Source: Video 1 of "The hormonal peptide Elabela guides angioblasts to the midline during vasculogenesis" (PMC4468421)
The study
The authors image living zebrafish embryos to follow angioblasts, the endothelial precursors that build the first axial vessels (dorsal aorta and cardinal vein). They test which signals control the behaviour of these cells, using mutants, morpholino knockdown, inhibitors, misexpression and cell transplantation.

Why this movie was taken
It is the wild-type reference, against which embryos with disturbed signalling can be compared. The embryo carries Tg(fli1a:EGFP)y1, used to visualise angioblasts (green); no other colour is shown. It is a single-panel confocal time-lapse of a living embryo, anaesthetised with tricaine, mounted in agarose and kept at 28.5°C. The view is probably dorsal, as in the matching figure; which end is anterior is not stated. The movie covers 12.5 to 16 hours post fertilisation in 12 frames, so about 19 min apart if evenly spaced (the interval is not given). No clock is printed. Scale bar 20 µm.

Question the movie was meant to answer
How are the angioblasts arranged in a normal embryo at this stage, and does their position or arrangement change over time, and if so how?

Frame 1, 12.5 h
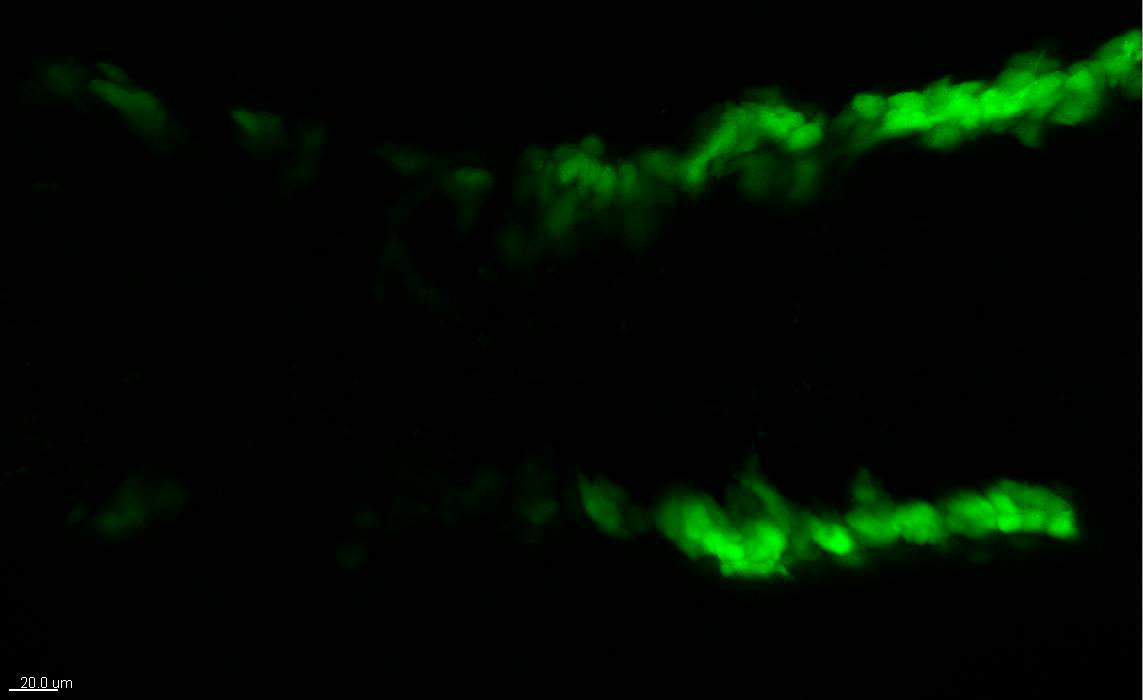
Angioblasts, the endothelial precursors of the dorsal aorta and cardinal vein, sit at this moment in two bilateral populations, and in the densely labelled half the midline between them is still free of labelled cells. The fli1a promoter drives EGFP in these cells and marks them against unlabelled somites, neural tube, notochord and endoderm; it can also label some blood-lineage progenitors.

Earlier zebrafish work shows that angioblasts arise in the lateral plate mesoderm and migrate medially to assemble the axial vessels beneath the notochord, roughly from anterior to posterior (PMC8863375). That journey needs motility, contact between neighbours and some cue for direction. This wild-type movie sets the normal route and timing against which embryos with disturbed signalling can be judged.

At 12.5 h the two stripes lie roughly 130–180 µm apart. In the brighter half the cells are packed into near-continuous cords, suggesting they remain in close contact; toward the other end they are sparse and dim, through lower reporter expression, fewer cells or greater depth. There, a faint forked cell from one stripe already reaches within about 15 µm of the halfway line. Elsewhere a few cells project tapered ends toward the midline. These are probably early migrants, but one frame cannot establish movement.

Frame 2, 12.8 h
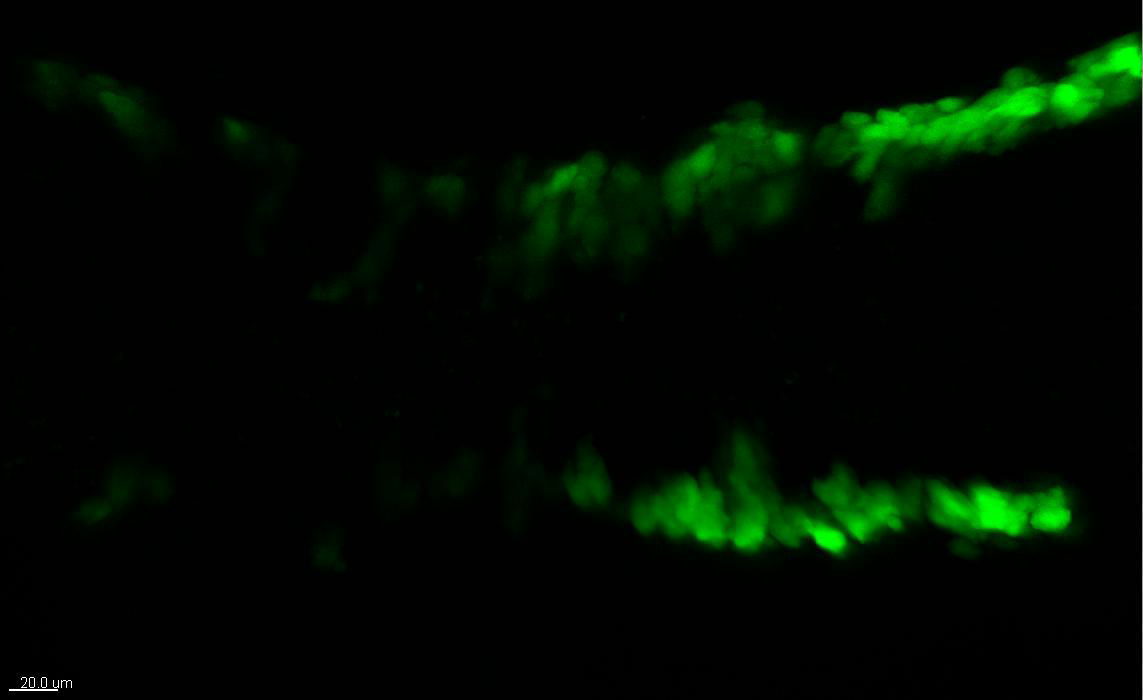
Angioblasts on both sides are moving toward the midline, which supports the earlier guess that the medially pointing cells were early migrants. In the nearer cord of the pair, the tapered projection has become a broad column of elongated cells whose tip lies roughly 10–15 µm farther medial, still joined to the cord at its base. On the opposite side, cells now bulge inward and a new finger leaves a previously straighter part of the cord. Because the two sides shift in opposite directions, whole-embryo drift cannot explain this.

The lateral edges also shift inward slightly, so whole-tissue convergence probably adds to active crawling. The leaders' elongation and continued contact suggest protrusive migration with followers attached, though the cue is not visible here. Cells leave as local clusters with narrow gaps between some of them; somite boundaries may shape these routes, but somites are unlabelled.

The midline stays unoccupied only between the bright cords. In the sparse half, the faint forked cell has changed into a long oblique one whose end is now close to the midline, and a thin faint process reaches inward from the opposite flank, so these scattered angioblasts are ahead of the dense ones.

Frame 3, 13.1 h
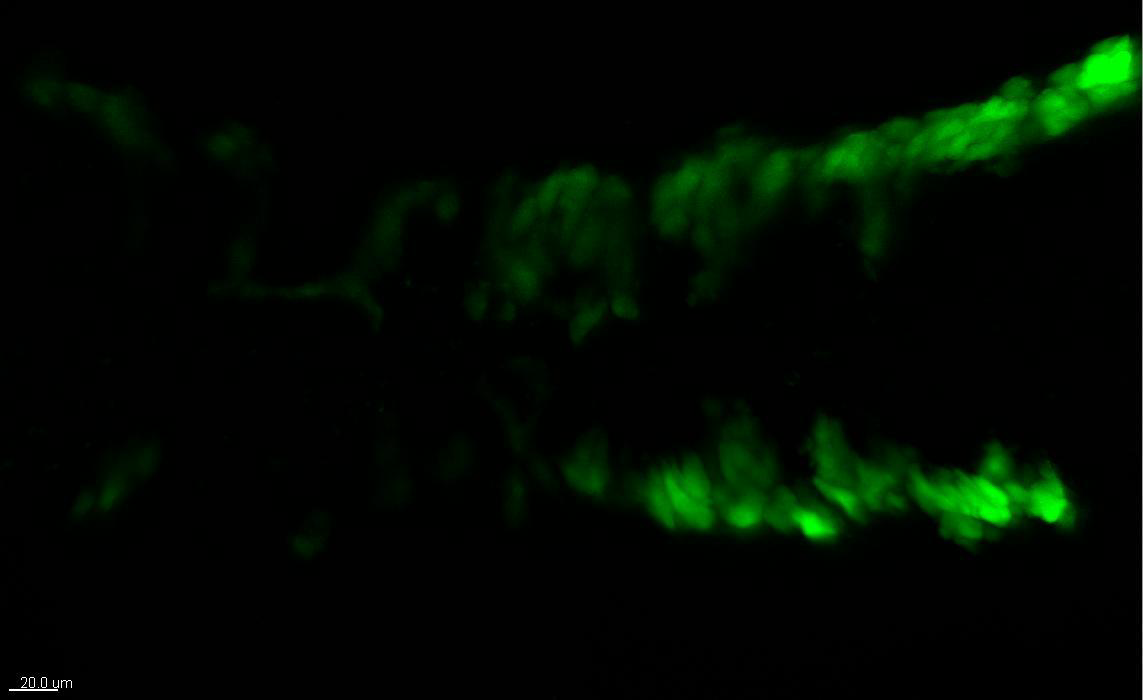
Angioblast migration is now spreading along both cords, and leaders outrun the tissue behind them. On one side a slender finger lengthens by roughly 20–25 µm while its base stays joined to the cord; opposite, a second cluster extends by about 20 µm and a third begins to protrude. The cords' outer edges shift inward by only about 5–10 µm, so convergence alone cannot explain the leaders' advance: they are probably crawling, about 1 µm/min at the fastest tips.

Progress differs along the axis. The far end of one bright cord is still compact, the middle group has sent cells nearly to the midline, and in the sparse region the early faint cells now form a continuous thin strand parallel to the body axis. This suggests that arrivals turn and link lengthwise, perhaps the first step toward an axial cord.

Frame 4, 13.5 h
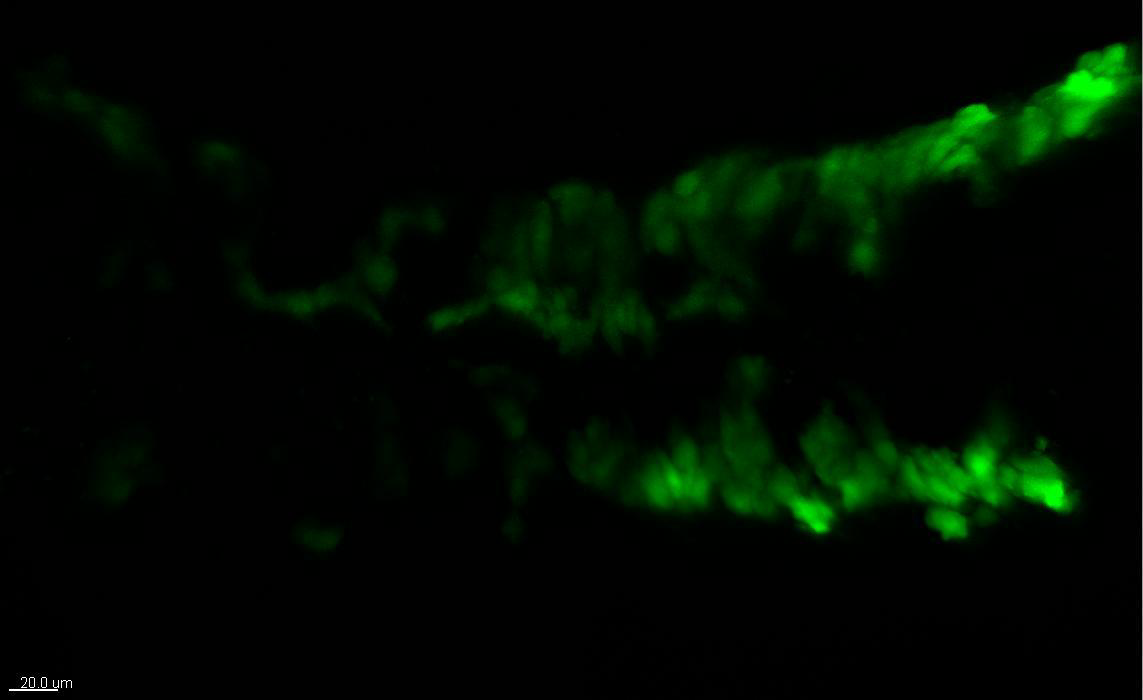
The angioblasts that arrived first are now assembling lengthwise, while those behind them are still crossing. In the middle group, the separate medial tips have merged into a nearly continuous band parallel to the body axis, and one cell extends a slim process along that line toward the sparse strand, leaving a gap of about 15 µm. A neighbouring cluster's tip has also spread lengthwise. This strengthens the idea that angioblasts turn near the midline and link up, probably through cell-cell adhesion; what stops them there is not visible.

Migration is uneven. On the opposite side one leader gains roughly 15–20 µm, still connected to its column, bringing the two sides within about 20 µm. The slender finger's tip hardly advances, but a rounded cell body now fills it, suggesting extension first and cell-body catch-up later. My 1 µm/min is therefore a peak, not a steady speed. A few bright cells remain at the lateral edge, perhaps later migrants or blood-lineage cells.

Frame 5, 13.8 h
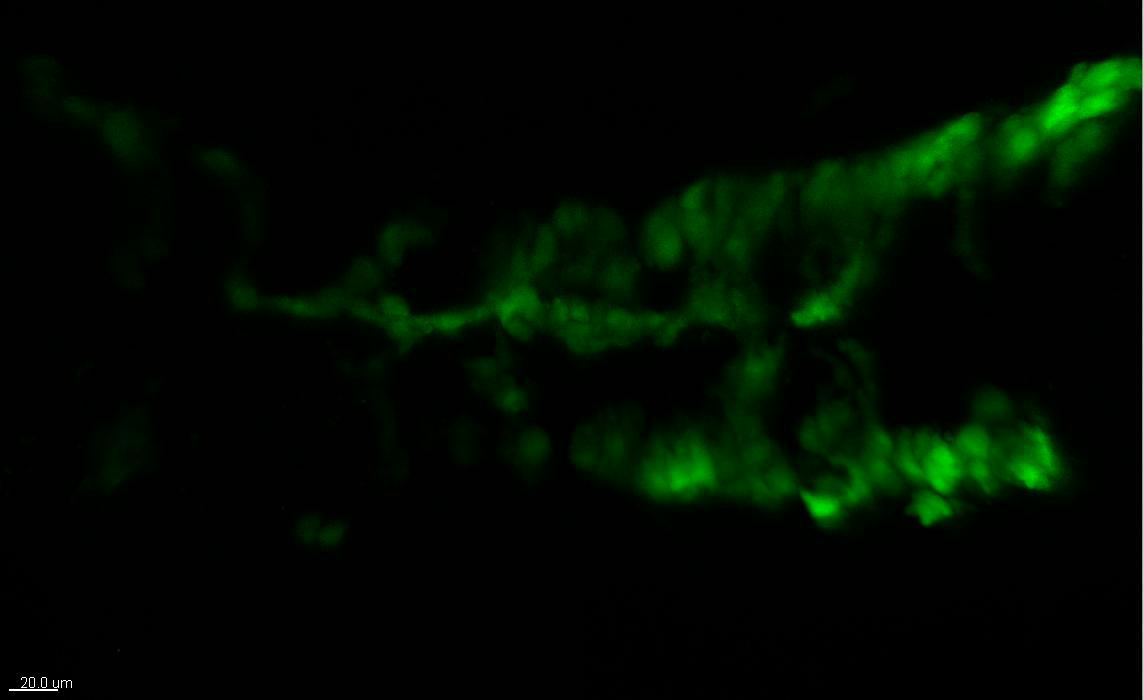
Angioblasts have now linked into a continuous midline strand, the first axial cord visible here. The process reaching along the axis from the middle group has closed its gap of about 15 µm and met the sparse strand, so connected cells span roughly 200 µm. This supports lengthwise joining after arrival, though fluorescence cannot show whether junctions have formed.

The slender finger that had stalled surges: its leader's body moves about 30 µm and its tip about 35 µm, bending and elongating toward the end of the new cord while trailing a thin tail of cells. If this is the same cell, that is 1.6–1.8 µm/min, so my 1 µm/min peak was too low, and migration is stop-and-go. Its turn may reflect attraction to angioblasts already there, or a path constrained by surrounding tissue.

The opposite column now nearly touches the cord, and thin arched processes leave its neighbouring cluster. A faint process also leaves the previously compact far end, and at the outermost sparse end faint cells from the two flanks have closed to about 40 µm. Midline assembly is therefore probably spreading from the middle toward both ends of the field.

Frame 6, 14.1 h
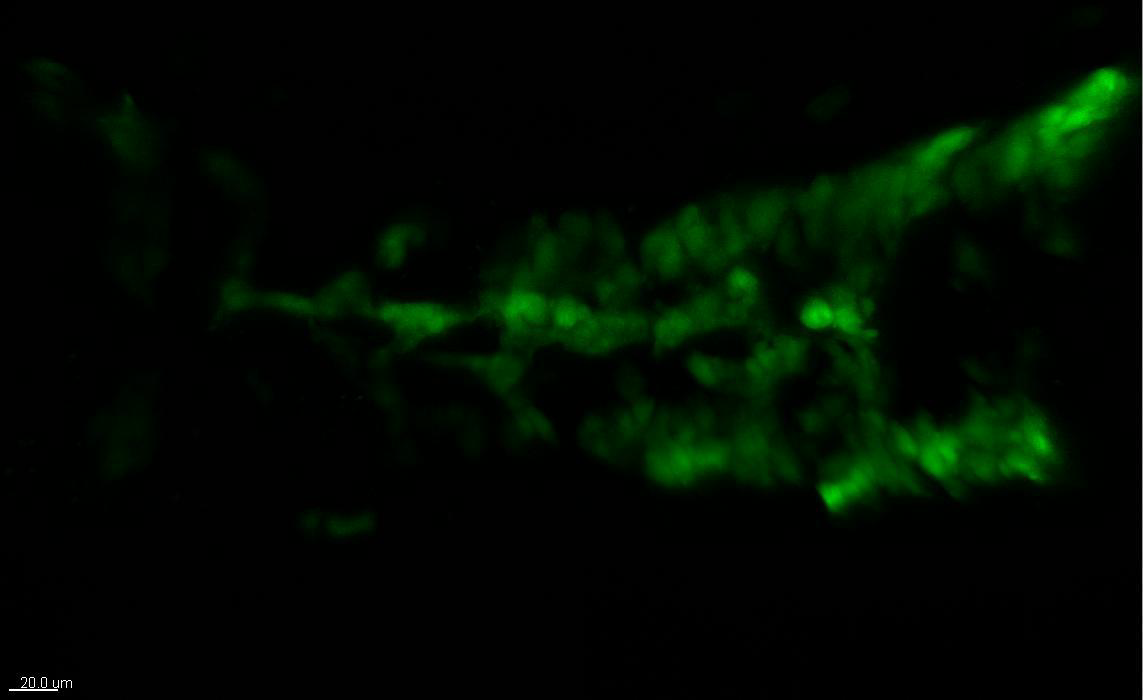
Angioblasts from the opposite side are now arriving and turning along the body axis beside the first cord. The tip of their leading column has swung lengthwise and sent a cell about 20–25 µm along the cord's flank, leaving a dark gap between them. Farther toward the sparse region, another late arrival elongates in parallel. The two sides are therefore not simply fusing on contact. Both seem to read the same axial direction, perhaps from midline tissue or from neighbouring angioblasts, and may merge later.

The fast leader has stopped. Its tip has rounded into a bright cell about 12 µm across, with another cell against it, still roughly 15–20 µm short of the cord. It may be preparing to divide or pausing after arrival; no nuclear marker distinguishes these. Arched cells from the opposite cord now reach this cluster, nearly bridging the midline. At the far end, a faint cell body lies where only a process was seen before, consistent with body-after-process migration.

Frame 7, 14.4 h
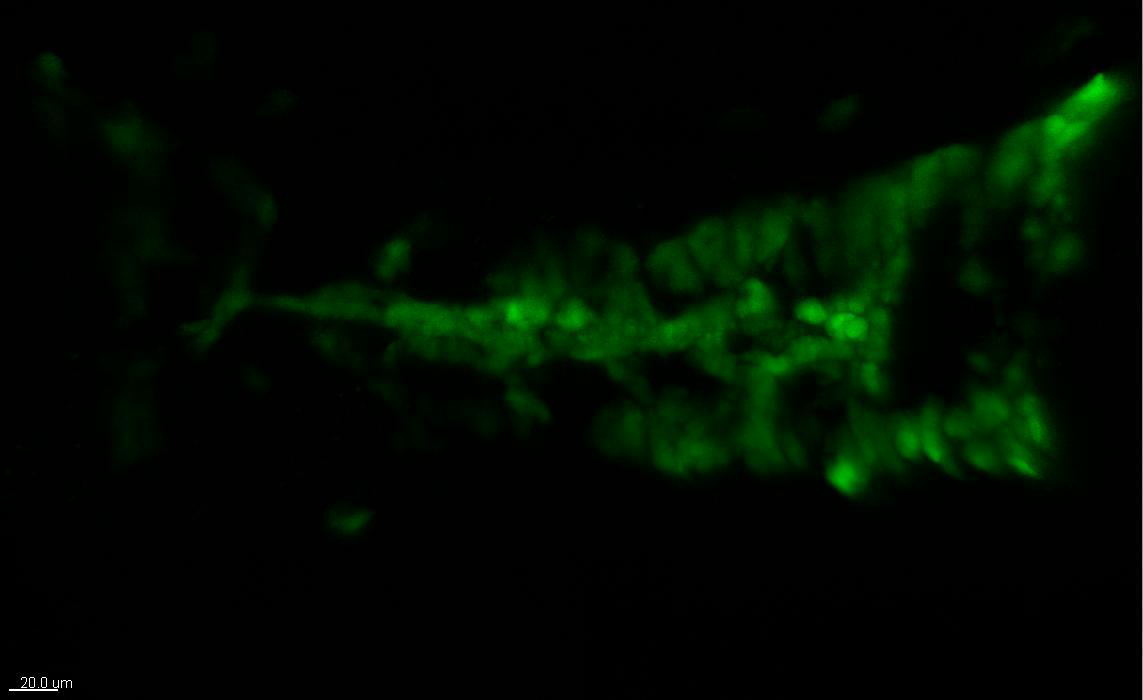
Angioblasts from the two sides are now merging into one midline cord. The dark gap between the opposite leaders and the first cord has largely closed, leaving a broader band with one small hole near its brighter-end margin. Alignment therefore came first and merging about 20 min later, perhaps as cells zip together by adhesion; fluorescence cannot show whether vessel identity or a lumen exists.

Opposite-side cells also stretch lengthwise beside the fast leader's cluster, linking it to the cord, while the leader itself barely moves. Its neighbour now appears as two abutting round cells, suggesting division, although overlapping cells could look the same. Behind them, followers form columns running from both lateral cords.

Both ends are still open but closing. At the bright end, faint rounded cells now lie medial to both cords. At the outermost sparse end, faint sheets of cells from the two flanks have come within about 12 µm of each other. Between them and the cord, the strand's tip forks and reaches roughly 12–15 µm farther, so the cord is still recruiting or exploring along the axis.

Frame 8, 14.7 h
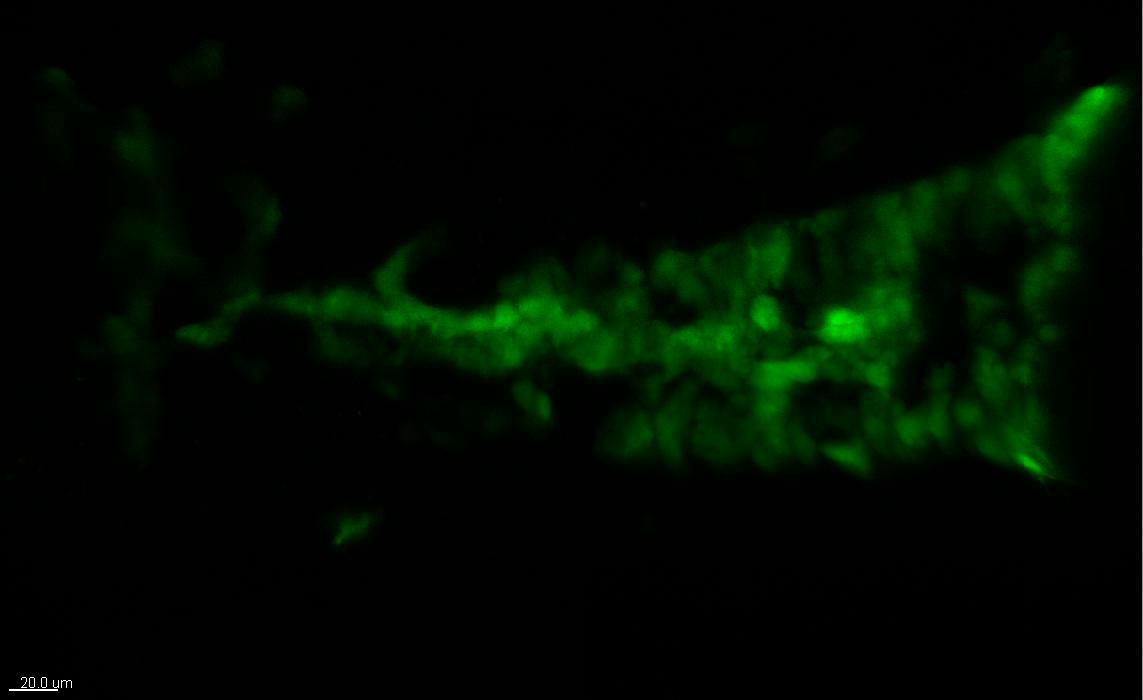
Angioblasts are now bridging the midline at both ends of the field, so these regions close as the middle did earlier. At the bright end, faint rounded cells seen at 14.4 h have become columns reaching inward from both lateral cords, and the cells between them leave only narrow gaps. At the outermost sparse end, faint cells from the two flanks meet for the first time. This fits the spread from the middle suggested at 13.8 h rather than a sweep in one direction.

Beside the fast leader's cluster, a medial cell that was separated from the opposite cord is now joined to it by a second column, leaving an unlabelled gap between the two bridges. A bright straggler at that cord's outer edge flattens and moves inward by roughly 10 µm, supporting late migration, though its identity remains unknown. Near the sparse end, a formerly isolated cell stretches into an arch and joins the axial strand.

The bright pair stays together and the neighbouring round cell is no longer distinct, so division remains unproven. The strand's forked tip is now a single process, suggesting one branch was withdrawn during exploration.

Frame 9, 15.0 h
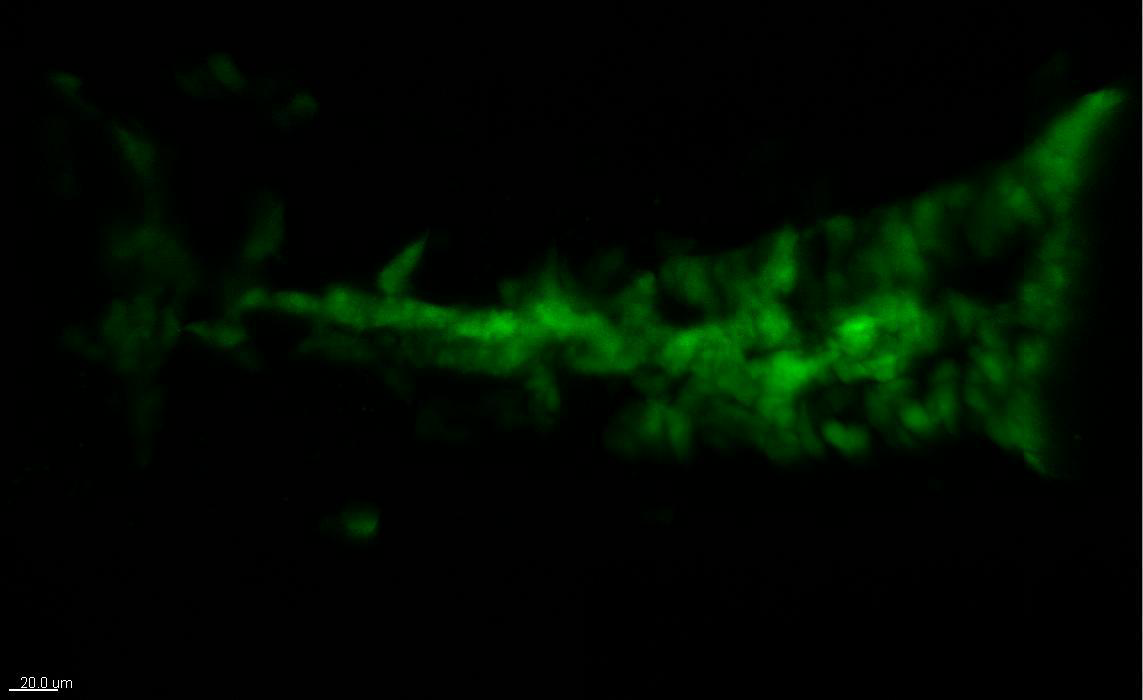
Angioblasts are consolidating the midline cord and extending it toward the late, bright end. The fast leader's cluster, previously joined to the cord through flanking cells, now connects directly by a narrow bridge to a bright, thickened node where the opposite-side bridge meets the midline. A rounded cell nearby, distinct at 14.7 h, is now continuous with the cord and with a column behind it. Beyond the cluster, the gap to the late-end cells shrinks from roughly 20–25 to about 10 µm, so neighbouring axial segments are probably linking as before.

The straggler rounds up and moves inward by another 8 µm or so, while parts of its lateral cord thin, consistent with recruitment emptying the flanks. The bright pair now reads as one cell among neighbours, weakening the division idea.

At the sparse end, the tip cell is held to the strand by a thin neck and points a process toward the faint cells beyond, which are gathering at the midline. The arched cell has straightened but keeps its foot on the strand, so its attachment has lasted.

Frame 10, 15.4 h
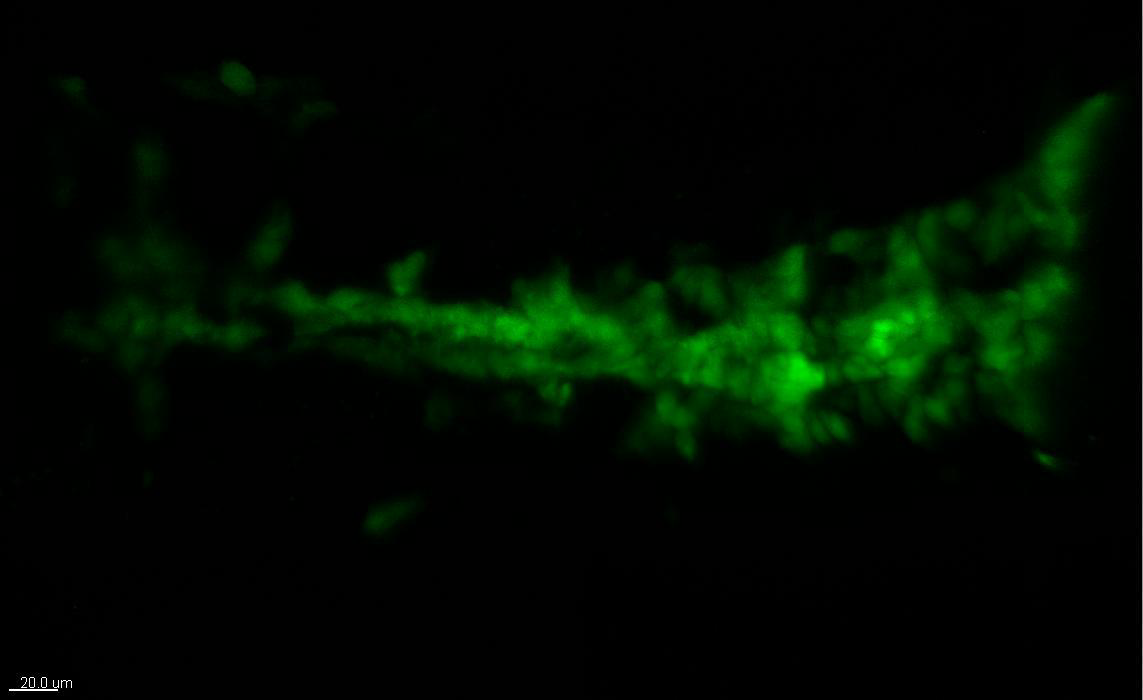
Angioblasts at the late end are now gathering at the midline, while the flanks behind them empty. Scattered cells there have condensed into a thicker medial group. The lateral cord on one side has thinned into separate rounded cells and columns, and on the other it has drawn inward, leaving one isolated sliver at its former edge. The straggler gains only about 4 µm more and now lies beside another rounded cell and a column feeding the cord, supporting late recruitment that slows on arrival.

The midline node becomes compact and bright with a blunt edge, probably from cells rounding or stacking, while the bridge I described at 15.0 h dims to a faint link, so that contact may be dynamic.

At the sparse end, the tip cell now merges with the faint cells beyond, joining that outermost group to the axial line. The bright end of the main strand draws back about 15 µm, but a dim connection to the tip cell persists, so cell bodies have probably shifted while thin contact was kept. A lone lateral cell nearby elongates and shifts along the axis and slightly inward.

